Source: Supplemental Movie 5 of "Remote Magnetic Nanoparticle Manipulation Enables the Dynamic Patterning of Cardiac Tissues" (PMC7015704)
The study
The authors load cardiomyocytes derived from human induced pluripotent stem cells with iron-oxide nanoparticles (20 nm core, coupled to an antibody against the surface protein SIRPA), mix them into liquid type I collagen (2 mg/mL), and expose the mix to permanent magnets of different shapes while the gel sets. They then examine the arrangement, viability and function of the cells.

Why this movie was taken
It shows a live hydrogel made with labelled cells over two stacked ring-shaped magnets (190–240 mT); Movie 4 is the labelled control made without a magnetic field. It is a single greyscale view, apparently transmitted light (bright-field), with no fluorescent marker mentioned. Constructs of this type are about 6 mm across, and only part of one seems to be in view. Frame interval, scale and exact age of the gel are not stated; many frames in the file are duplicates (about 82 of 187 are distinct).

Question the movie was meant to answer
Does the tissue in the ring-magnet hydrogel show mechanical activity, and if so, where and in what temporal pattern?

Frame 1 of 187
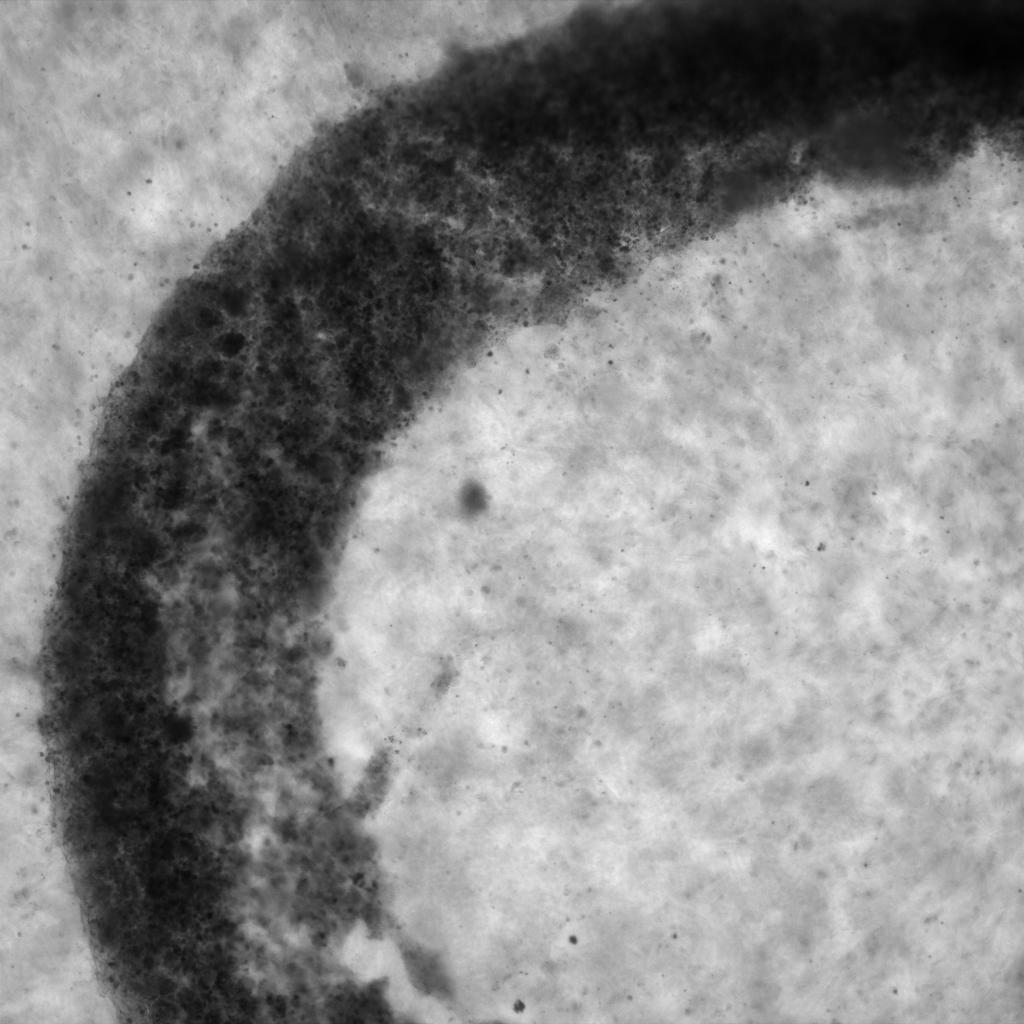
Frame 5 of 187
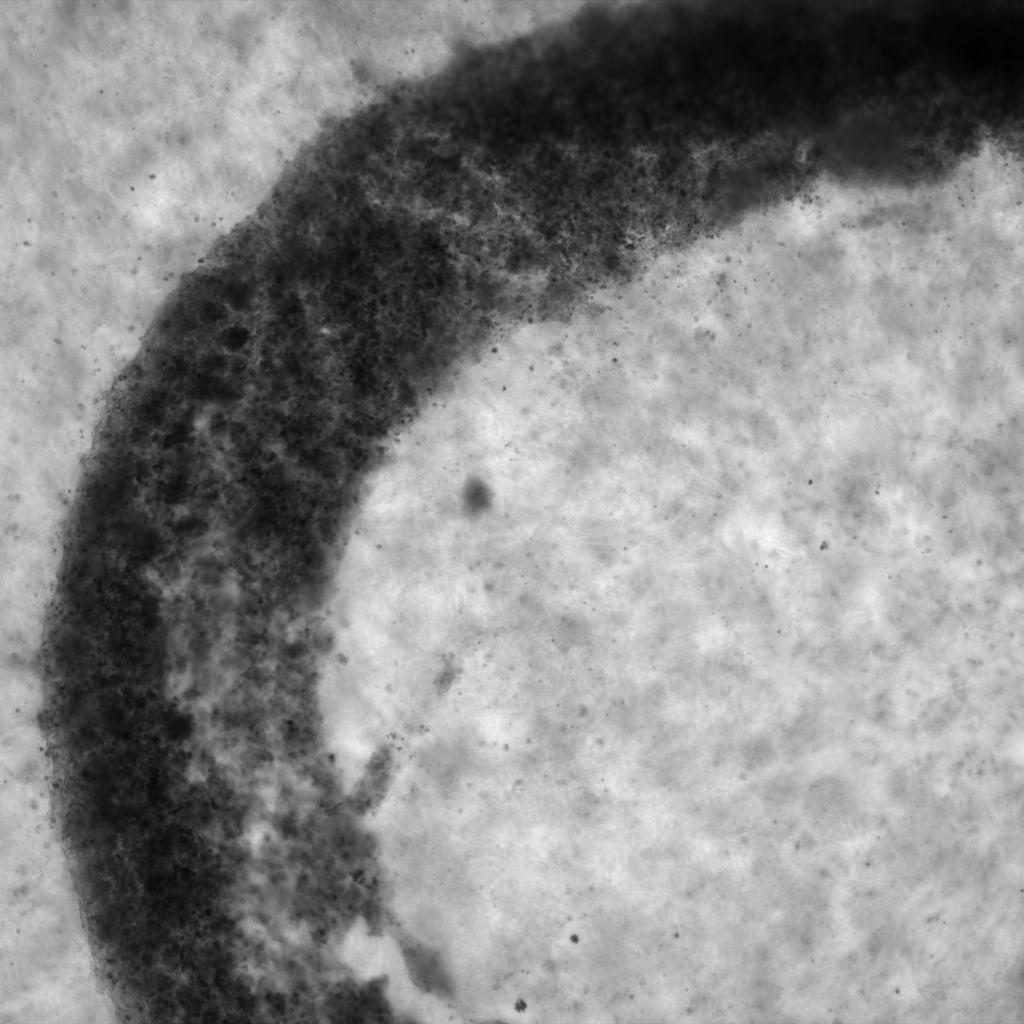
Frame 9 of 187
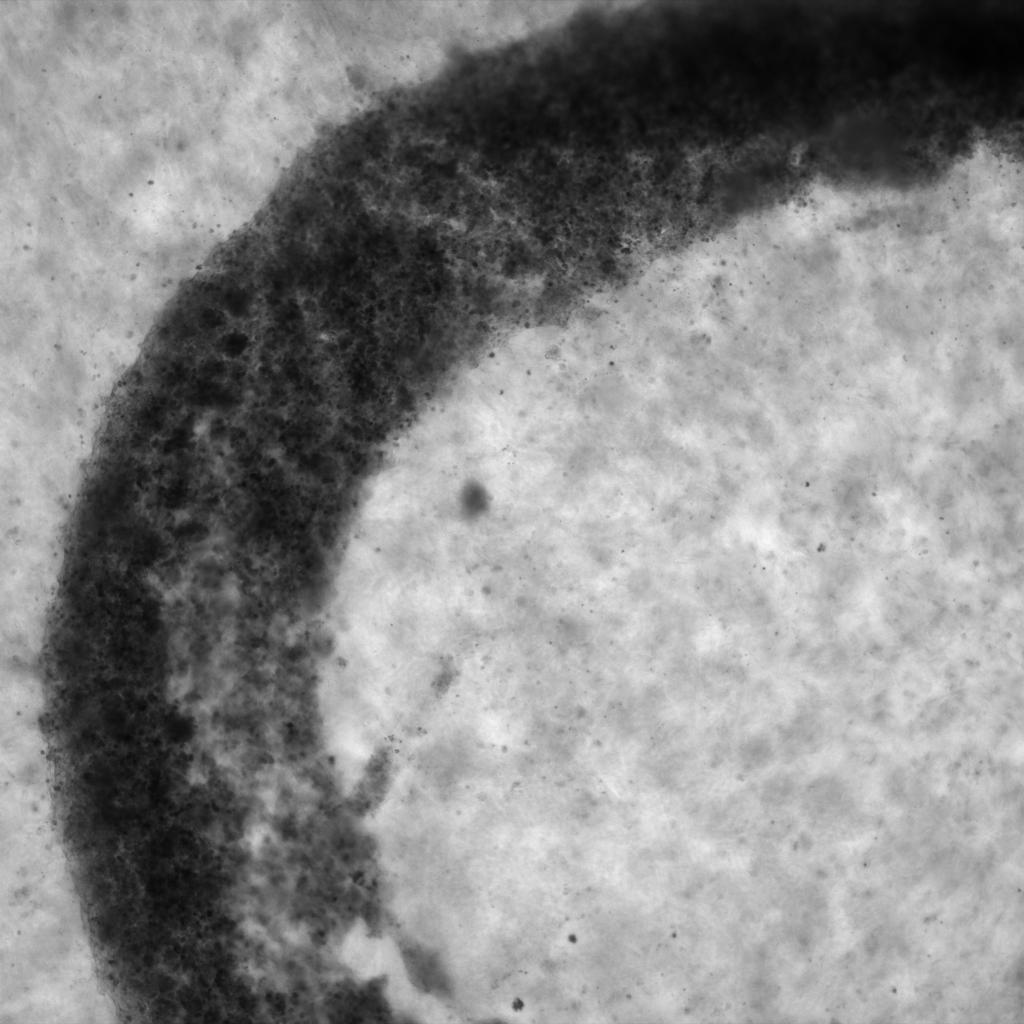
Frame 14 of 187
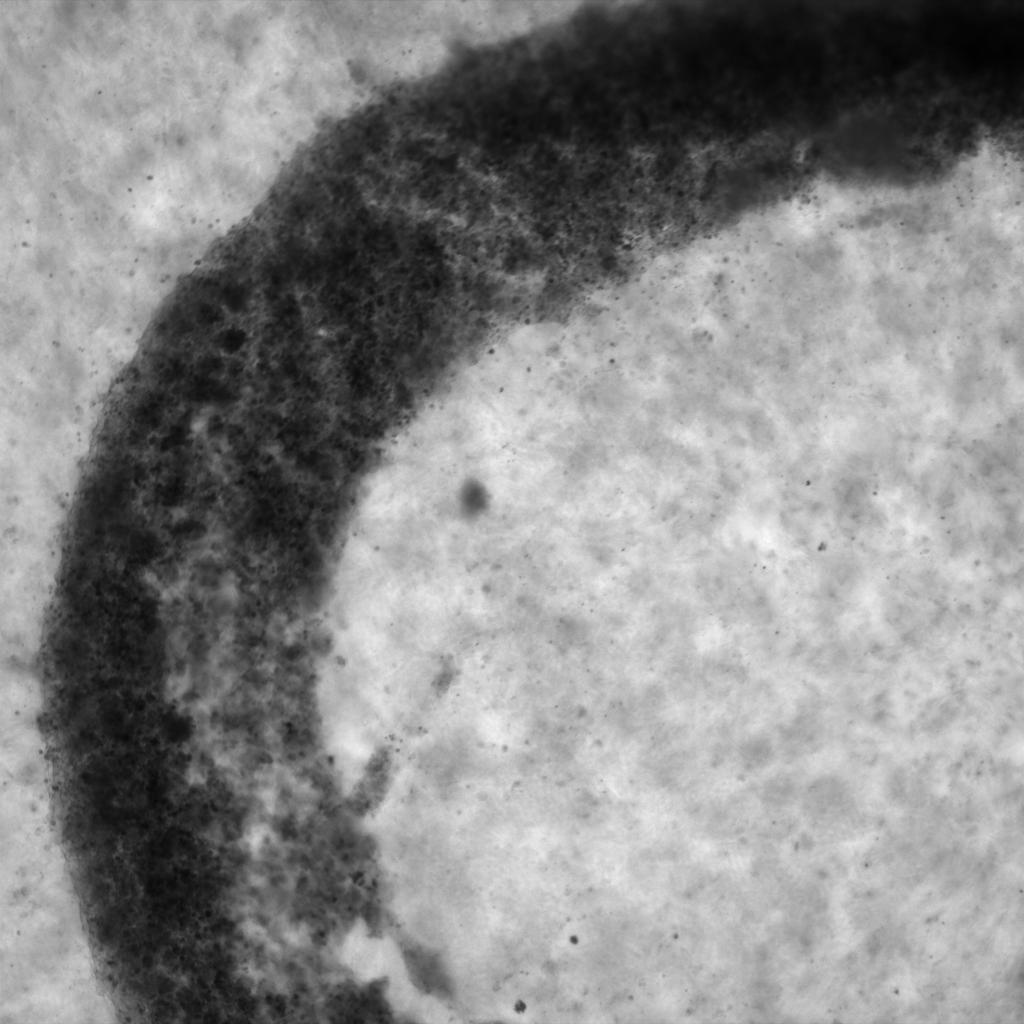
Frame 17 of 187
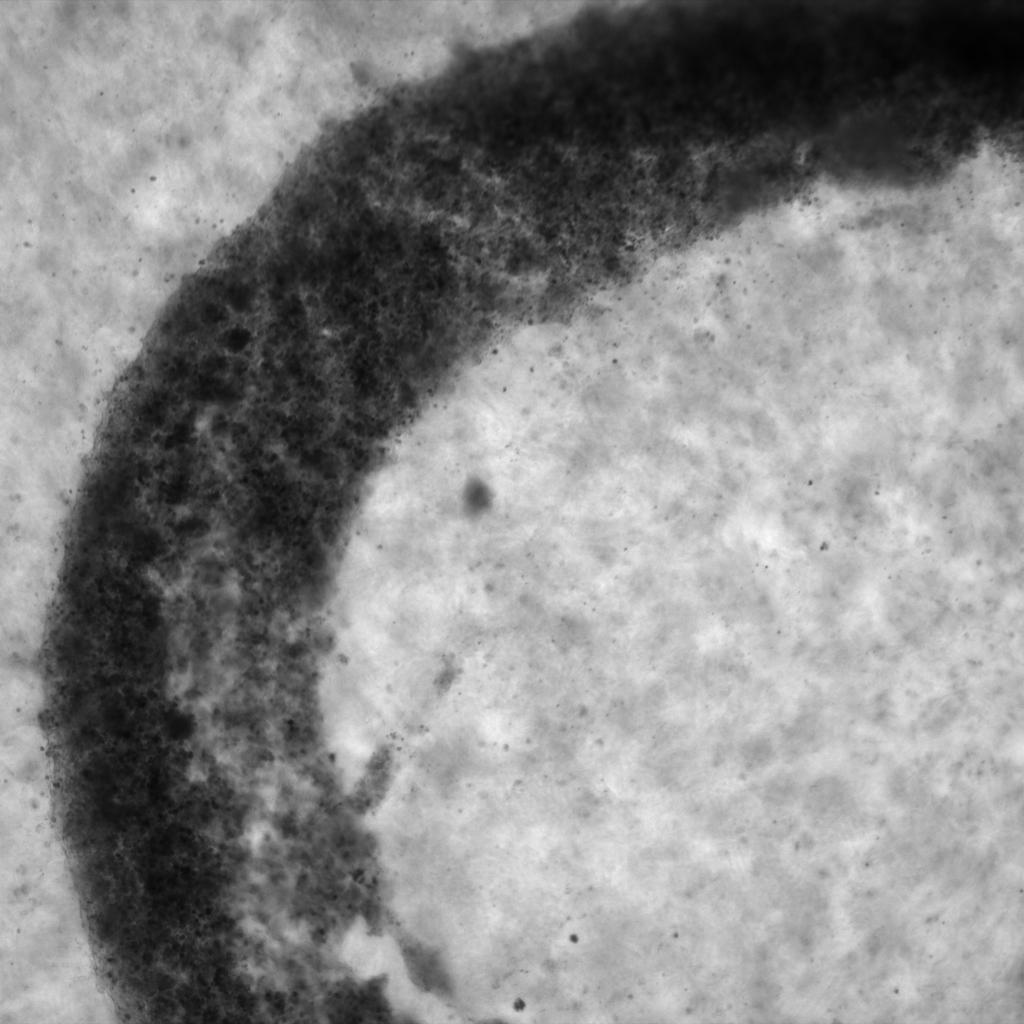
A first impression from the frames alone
Contraction travels one way along the band, in the same order in every beat. Seen: in all eight beats followed to frame 82 the upper arc shortens first, the shoulder about one frame later and the lower arm about one frame after that; lengthening runs in the same order. Neighbouring segments change length in opposite senses at the same moment, which stage drift or a single global twitch cannot produce. Inference: an impulse conducted through touching cardiomyocytes, giving the magnet-shaped tissue a functional path rather than separate beating islands. The background mentions no direction. Caution: the unpatterned control reportedly also shows a sweep, so the wave itself is not unique to the ring, and stretch passed from cell to cell could contribute.

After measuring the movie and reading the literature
Heart-tissue ring contracts in sequence, not all together
In one magnet-shaped ring of human heart cells, shortening started in the upper part of the visible band and reached the lower part about three frames (nearly a third of a beat) later in 17 of 17 beats, although the paper calls the beating synchronous; whether an electrical impulse sets this order was not tested.

The visible part of this magnet-shaped ring does not contract all at once. I tracked the tissue by optical flow and took the local length change along the band. The movie holds about 17 beats, 10.56 frames apart. In 17 of 17 the upper arc starts to shorten first, the shoulder 1.1-1.3 frames later, and the lower arm about 1-2 frames after that, depending on the strain measure. The total delay is 2.7-3.4 frames, about 0.3 of a beat. Lengthening follows the same order. Area strain and both halves of the movie agree, and a synthetic simultaneous contraction gave nearly equal phases.

One part of the finding fails. Travel is not one-way along the whole visible band: the lowest part is earlier than its neighbour in 17 of 17 beats by both strain measures, and landmarks and lateral strips give no consistent order within the lower arm. Two meeting fronts or uneven tissue could do this; neither was tested.

Whether this is conduction was also not tested: nothing electrical was recorded. Pulling between segments certainly contributes, since the upper arc shortens while the lower arm lengthens. I had hoped that fast shortening would reveal active contraction, but it is significant in 9 of 12 segments only, and the cell-poor gel inside the ring shows it too, with intermediate lags. What still favours local contraction is amplitude: area strain in the lower arm (1.8-1.9%) is no weaker than in the upper arc (1.5%) and about twice that of the gel. Sequential active contraction following a conducted impulse is about 65% likely. In similar cell sheets contraction order can differ from electrical order (PMC7511828).

The one unpatterned control also shows a sweep, in 12 of 12 beats and with nearly the same period. So the idea that the magnet-made shape supplies the functional path is not supported.

The source paper reports only 'synchronous mechanical activity' in both gels; its three figures and supplementary legends plot no timing. Synchronous is fair for one shared rhythm, not for simultaneous contraction. Ordered spread and circulating waves were mapped directly in other human cardiomyocyte rings (PMC6946709; PMC7070090). A circulating wave fits the visible gradient, but about two-thirds of the ring is unseen and the solid control is just as regular. This is a sound but modest new case of a known kind, from one ring.

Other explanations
1. Passive or viscoelastic transfer from one or more active sites, some out of view (0.20). For: opposite length changes; 0.4-0.8% strain; passive gel shows similar waveform and graded lags. Against: strain amplitude does not decay down the band and exceeds that of gel; end-to-end lag is about 0.3 cycle, not the half cycle of a simple elastic spring in series. It surely contributes.
2. Near-simultaneous excitation with regionally different contraction delay (0.10). For: contraction order need not follow electrical order in hiPSC-CM sheets (PMC7511828). Against: smooth gradient in ring and sweep in control. Not testable here.
3. Drift, rolling shutter, copied frames or flow bias (0.03). Against: all frames distinct, no lag in normal displacement, synthetic control.
4. Within conduction: pacemaker versus a wave circulating round the ring. Pacemaker favoured: the solid control beats at nearly the same period with equal regularity, and lag flattens or reverses at the lower end. But the visible gradient equals 0.96-1.45 cycles per circuit (lags; angles), so circulation is not excluded.

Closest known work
Nearest: PMC6946709 (passages read): collagen rings of human stem-cell cardiomyocytes; optical mapping shows a wavefront from a primary pacemaker region in ventricular rings and re-entry in atrial rings. Same: collagen ring, ordered propagation. Differs: mould not magnet; voltage dye, not bright-field strain.
PMC7070090 (passages read): self-organised hiPSC-CM rings, calcium imaging, re-entrant waves about 2 cm/s at 2-4 Hz with no long rest. PMC7031392 (passages read): model and maps of such waves.
PMC7511828 (passages read): motion and field potentials in hiPSC-CM sheets; contraction and electrical order can differ; possible passive stretch.
PMC6895104 (passages read): image-correlation maps of contraction timing and mechanical propagation.
Not opened: PMC10250274 (abstract).
What is left as new: only the measured delay and order in this magnet-patterned gel and its control, n = 1 each, against the word 'synchronous'.

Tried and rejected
Looped or copied frames. Drift and flow bias by synthetic simultaneous contraction. Rolling shutter. Rotation artefact, by area strain. Shortening/lengthening rate as a test of active contraction: withdrawn, because passive gel gives similar ratios. Order inside the lower arm: landmarks, smaller windows and lateral strips disagree. Absolute wave speed: not given, since no frame interval or movie scale is stated.

